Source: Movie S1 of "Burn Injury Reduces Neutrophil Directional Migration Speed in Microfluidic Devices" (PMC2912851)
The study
The authors built a pump-free microfluidic device to measure the migration of single human neutrophils in a chemoattractant gradient, and used it on blood samples from healthy volunteers and burn patients.

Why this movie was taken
It is part of validating the device. Neutrophils were isolated from the blood of a healthy volunteer. The device was first filled with the chemoattractant fMLP (100 nM) and fibronectin; cells in buffer then replaced the solution in the main channel, leaving fMLP in the narrow side channels, which are closed at their far end. Diffusion sets up a gradient along each side channel, with more fMLP away from the main channel. Side channels are 6 µm wide and 3 µm high. Layout: the main channel appears to be at the left, with parallel side channels running to the right. No fluorescent marker is described; images are greyscale, 20× magnification. One image per minute for ten minutes according to the caption (the file has 9 frames); no printed clock or scale bar.

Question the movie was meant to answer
How do individual neutrophils behave in the array over time; do they move, and if so in which direction, how fast and how steadily?

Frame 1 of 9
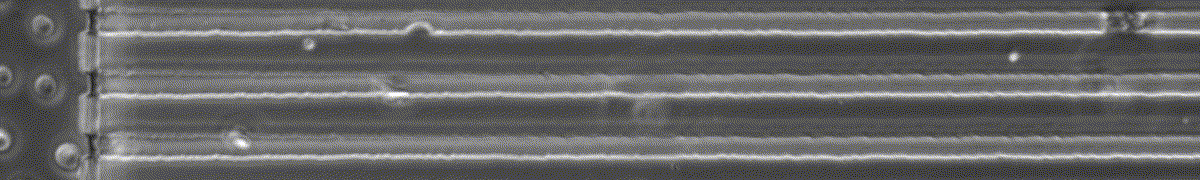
Human neutrophils patrol the blood as round cells and crawl toward sites of infection by reading chemical cues. Here the cue is fMLP, a formylated peptide like those bacteria shed, which neutrophils detect through formyl peptide receptors. In other work, these G-protein-coupled receptors drive actin polymerisation at a leading edge while myosin contracts the rear, and integrins grip surfaces such as the fibronectin supplied here. A side channel 6 by 3 µm is narrower than a resting neutrophil, so a cell must deform to enter and can then only advance, stall or reverse. The experiment asks which of these each cell does, and how steadily, as fMLP rises toward the closed ends.

At this moment one neutrophil is already far inside: a dark body about 20 µm long fills the upper channel from wall to wall, some 330 µm from the main channel (scale estimated from channel width). Its length shows how far the walls stretch a cell of this volume. Recruitment has therefore probably begun before filming, though one frame cannot show whether it is moving. The smaller bright or arched bodies nearer the mouths of all three channels lack this wall-filling profile and are probably debris or wall marks. In the main channel lie several small rounded cells, one right beside the lowest mouth, where any fMLP leaking out would be dilute. At roughly 7–8 µm across they could be resting neutrophils or leftover red cells.

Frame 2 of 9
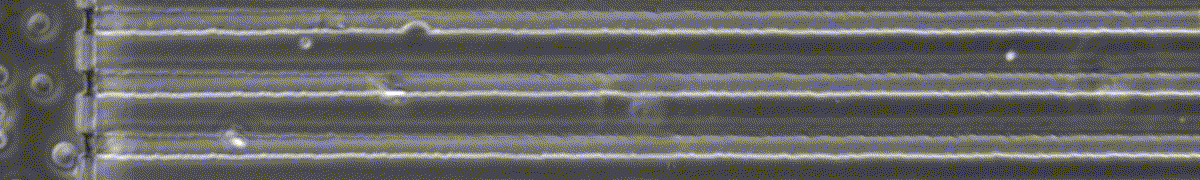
One neutrophil is in fast, directed migration while the rounded cells in the main channel hold still. The dark, wall-filling cell deep in the upper channel has gone from view a frame later. The narrow channel offers only two routes, and reversal would have needed more than 300 µm of travel through a length that is now empty, so the cell most likely crawled on toward the closed end, up the expected fMLP gradient. To leave the field it had to cover at least about 30–35 µm in one interval (scale estimated from channel width), at the upper limit of about 30 µm/min quoted for neutrophils (PMC10309577). Its actin-driven front is probably pushing forward continuously, with the walls suppressing turns.

The small bodies in the three channels keep their places relative to the walls, apart from a small drift of the whole field, and the rounded cell at the mouth has not entered. At the far edge of the main channel an irregular cell is just coming into view, the first sign of a motile cell outside the channels.

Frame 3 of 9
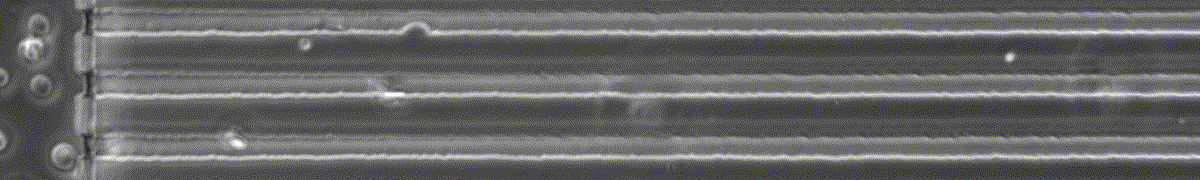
Motile cells are beginning to gather near the mouths, but no neutrophil enters a side channel in this interval. A brighter, irregular cell now lies between the two upper rounded cells, where there was open floor a minute earlier. Its uneven outline and bright, thick edge fit an activated neutrophil that is ruffling its membrane, probably through actin polymerisation after formyl peptide receptors are engaged. The similar textured body at the far edge of the main channel is no longer in its old place, so this may be the same cell after crawling a little over 20 µm. With one image per minute, I cannot exclude a different cell drifting or settling in.

The rounded cells hold position, including the one at the lowest mouth. Either neutrophils in almost the same surroundings respond unequally, or these small rounded cells are not neutrophils. The bodies in the channels are unchanged again, which strengthens the case that they are residue or wall features rather than active migrants.

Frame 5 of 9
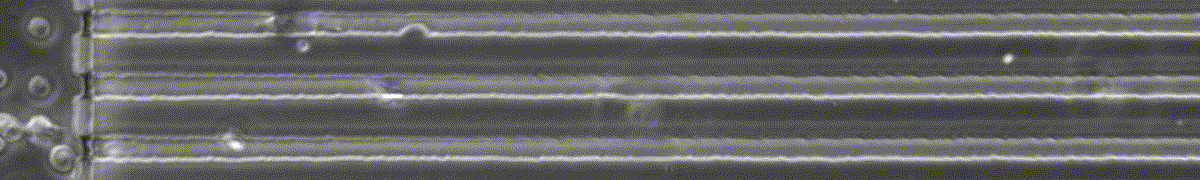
A second neutrophil is recruited into the upper channel and crawls inward. Over these two intervals it is first seen, bright and thin, just inside the mouth, and one frame later as a dark body filling the channel about 60 µm in. That step of roughly 55 µm (scale estimated from channel width) runs away from the main channel, up the expected fMLP gradient. The irregular cell that lay between the two upper rounded cells has left its place and is a plausible source, although a cell from out of view could also have entered. Squeezing through the mouth did not noticeably delay the cell, as expected if actin protrusion and rear contraction were already coordinated. The speed is well above the 15–18 µm/min averages reported for neutrophils migrating toward fMLP in channels (PMC4260850, PMC5789854), so the scale or the nominal one-minute interval may be off.

Outside, an irregular, spread cell first lies against the rounded cell at the lowest mouth; a frame later two such cells lie close together there, so motile cells are collecting near that entrance. The rounded cell itself stays put, so proximity alone does not trigger its entry. The older bodies in the channels do not move.

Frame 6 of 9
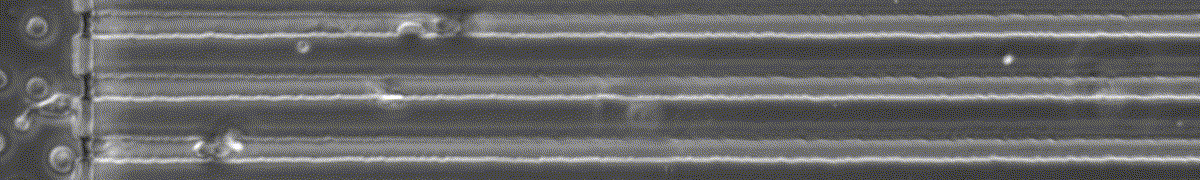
Two neutrophils now show directed migration away from the main channel, up the expected fMLP gradient. In the upper channel, the dark cell advances about 54 µm in one interval (scale estimated from channel width), the same step as before, and has already squeezed past the fixed, arched body without an obvious stall.

In the lowest channel, which held no migrating cell a frame ago, a dark body now lies about 38 µm inside, against the older bright body. One of the two irregular cells that lay near this mouth has probably entered, deforming to the channel and advancing within a single interval.

Outside, the other irregular neutrophil has polarised: a broad front meets the wall beside the middle mouth, while a thin tail trails to a rounded knob. Actin protrusion in front and myosin contraction with slow rear detachment probably produce this shape, though the knob could be a second, tethered cell. The rounded cells remain in place.

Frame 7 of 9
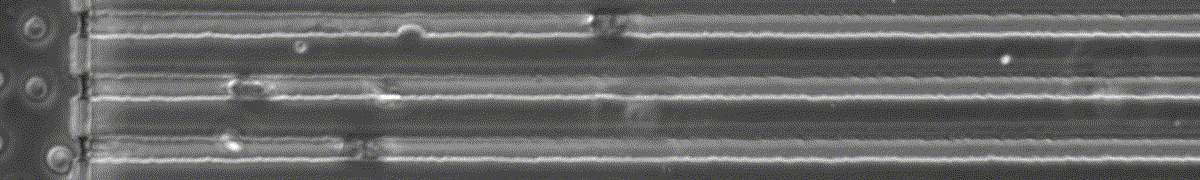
All three side channels now hold a neutrophil that has moved up the expected fMLP gradient. The polarised cell outside the middle mouth has disappeared, tail and knob together, and a compact body now fills that channel about 50 µm inside, so the same cell most likely squeezed in. The knob was therefore probably its trailing rear, not a second cell. Squeezing in and advancing within one interval suggests that actin protrusion and myosin-driven rear retraction were already well coordinated.

The other two migrants each advance about 50 µm (scale estimated from channel width), the lowest one passing the older bright body beside it. That body stays put, as the arched one did in the upper channel, so both are more likely residue or wall features than stalled cells. The upper cell's repeated inward steps show persistence without visible reversal. Such speeds are high for neutrophils, so my width-based scale or the nominal one-minute interval may be off.

The rounded cells still have not entered, consistent with unequal priming or adhesion, or with their not being neutrophils.

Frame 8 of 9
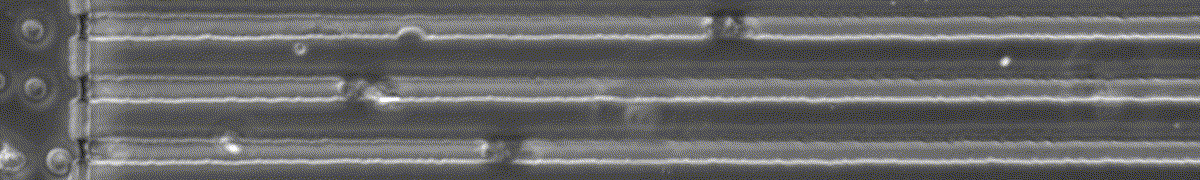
All three channel neutrophils keep crawling away from the main channel, up the expected fMLP gradient, with no visible reversal. Their paces now diverge: the lowest cell gains about 45 µm, the upper about 39 µm and the middle about 35 µm (scale estimated from channel width). The upper cell has slowed from about 50 µm in the previous interval, when it matched the lowest one, so an uneven frame interval cannot explain the change. Sustained motility therefore probably rests on each cell's own balance of actin pushing the front and myosin retracting the rear, or on small differences between channels. Receptor signalling probably sets the direction, while the walls help stabilise one front-rear axis; this movie cannot separate the two influences. The middle cell now overlaps the older bright body with its front already level with it, so that body does not plug the channel.

In the main channel, a bright, irregular cell with a pointed projection now lies behind the rounded cell at the lowest mouth. It is probably an activated neutrophil arriving. The rounded cell itself still does not enter.

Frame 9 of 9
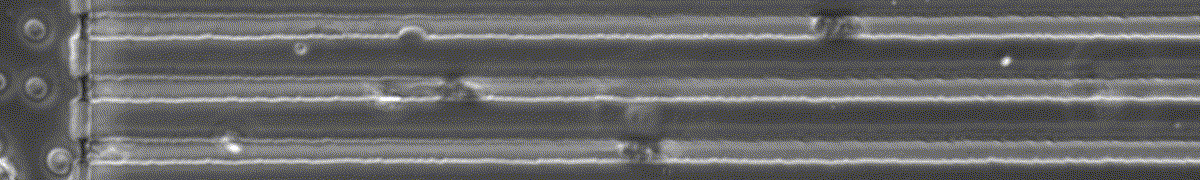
The three channel neutrophils sustain directed migration to the end of the movie, each still moving away from the main channel with no visible reversal. The middle cell passes the older bright body, which stays put. That supports residue or a wall feature, and suggests the cell is deformable enough to get by without an obvious stall.

The upper and middle cells gain roughly 33–34 µm and the lowest about 44 µm (scale estimated from channel width). The middle and lowest cells nearly repeat their last steps, while the upper one slows again although it lies deepest, where fMLP should be highest. At similar depths the middle cell also moves more slowly than the other two did. Local concentration alone therefore probably does not set speed; each cell's actin-myosin machinery, receptor desensitisation or its channel could.

Outside, a new bright, flattened body about 13 µm long lies along the wall between the upper and middle mouths, tapering to the lip of the upper one. It is probably another activated neutrophil probing the entrance. The bright, irregular cell behind the lowest mouth is still partly in view without entering, so activation does not guarantee immediate recruitment. The rounded cells remain outside. Without a uniform-fMLP control, confinement could also contribute to this persistence.

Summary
Neutrophils read fMLP through formyl peptide receptors, which in other work drive actin protrusion at the front and myosin contraction at the rear. Channels narrower than the resting cell confine that motility to one axis. Times are nominal, at one minute per frame.

At 0 min one neutrophil already lay deep in the upper channel; by 1 min it had left view, most likely inward. Irregular, probably activated cells then appeared among the rounded ones outside (1–4 min). A second cell was just inside the upper mouth at 3 min and about 60 µm in at 4 min; another was inside the lowest channel by 5 min. A polarised cell at the middle mouth (5 min) was apparently inside by 6 min. From 6 to 8 min all three advanced toward the closed ends, up the expected gradient. Each passed a small stationary body, probably residue or a wall feature. The rounded cells never entered. At 8 min another probable neutrophil lay flattened along the wall beside the upper mouth.

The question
The movie answers this partly. Some neutrophils do move, and every tracked step runs away from the main channel, without visible reversal (frames 4–9 for the upper cell, 6–9 for the lowest, 7–9 for the middle). By channel-width scale, the upper cell slows from about 55 to 34 µm per interval, the lowest goes from about 50 to 44, and the middle holds about 33–35. Motion is therefore persistent, with a fairly even pace in two cells and clear slowing in one. These speeds exceed the 17.5 µm/min average measured in other channels for healthy donors' neutrophils moving toward fMLP (PMC4260850). Absolute values are uncertain: there is no scale bar, and nine frames over ten minutes could mean a longer interval. Only three cells are tracked over several frames, pauses shorter than a frame are invisible, and without a control the gradient's role is unproven here. In that other study almost no healthy cells entered channels without chemoattractant.

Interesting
1. The rounded cells beside the mouths stay passive throughout. Unequal priming or adhesion could explain this, but their small, ringed look, about 7–8 µm across and less than the spread of the irregular cells, could also mean leftover red cells. I cannot tell which. Staining for CD66b and glycophorin A would separate them, and L-selectin shedding would report priming.

2. The three observed entries cluster between about 3 and 6 min. Early cells might recruit others by releasing leukotriene B4, a neutrophil chemoattractant whose production fMLP induces (PMC8764451), or cells may simply have needed time to settle and sense fMLP. My confidence in a relay is low: one cell was already deep inside at the start, and three entries are few. Blocking the BLT1 receptor and comparing entry times across many channels would test it.

3. Pace differs between cells and does not rise with depth. At similar depths the middle cell makes shorter steps than the other two, and the upper cell slows relative to the lowest over the same intervals, so uneven timing cannot explain it. This could reflect intrinsic motor differences, receptor desensitisation or channel variation. The difference is fairly clear, its cause is not. Tracking many cells in gradients and in uniform fMLP, with a tracer dye to map concentration, would separate these.

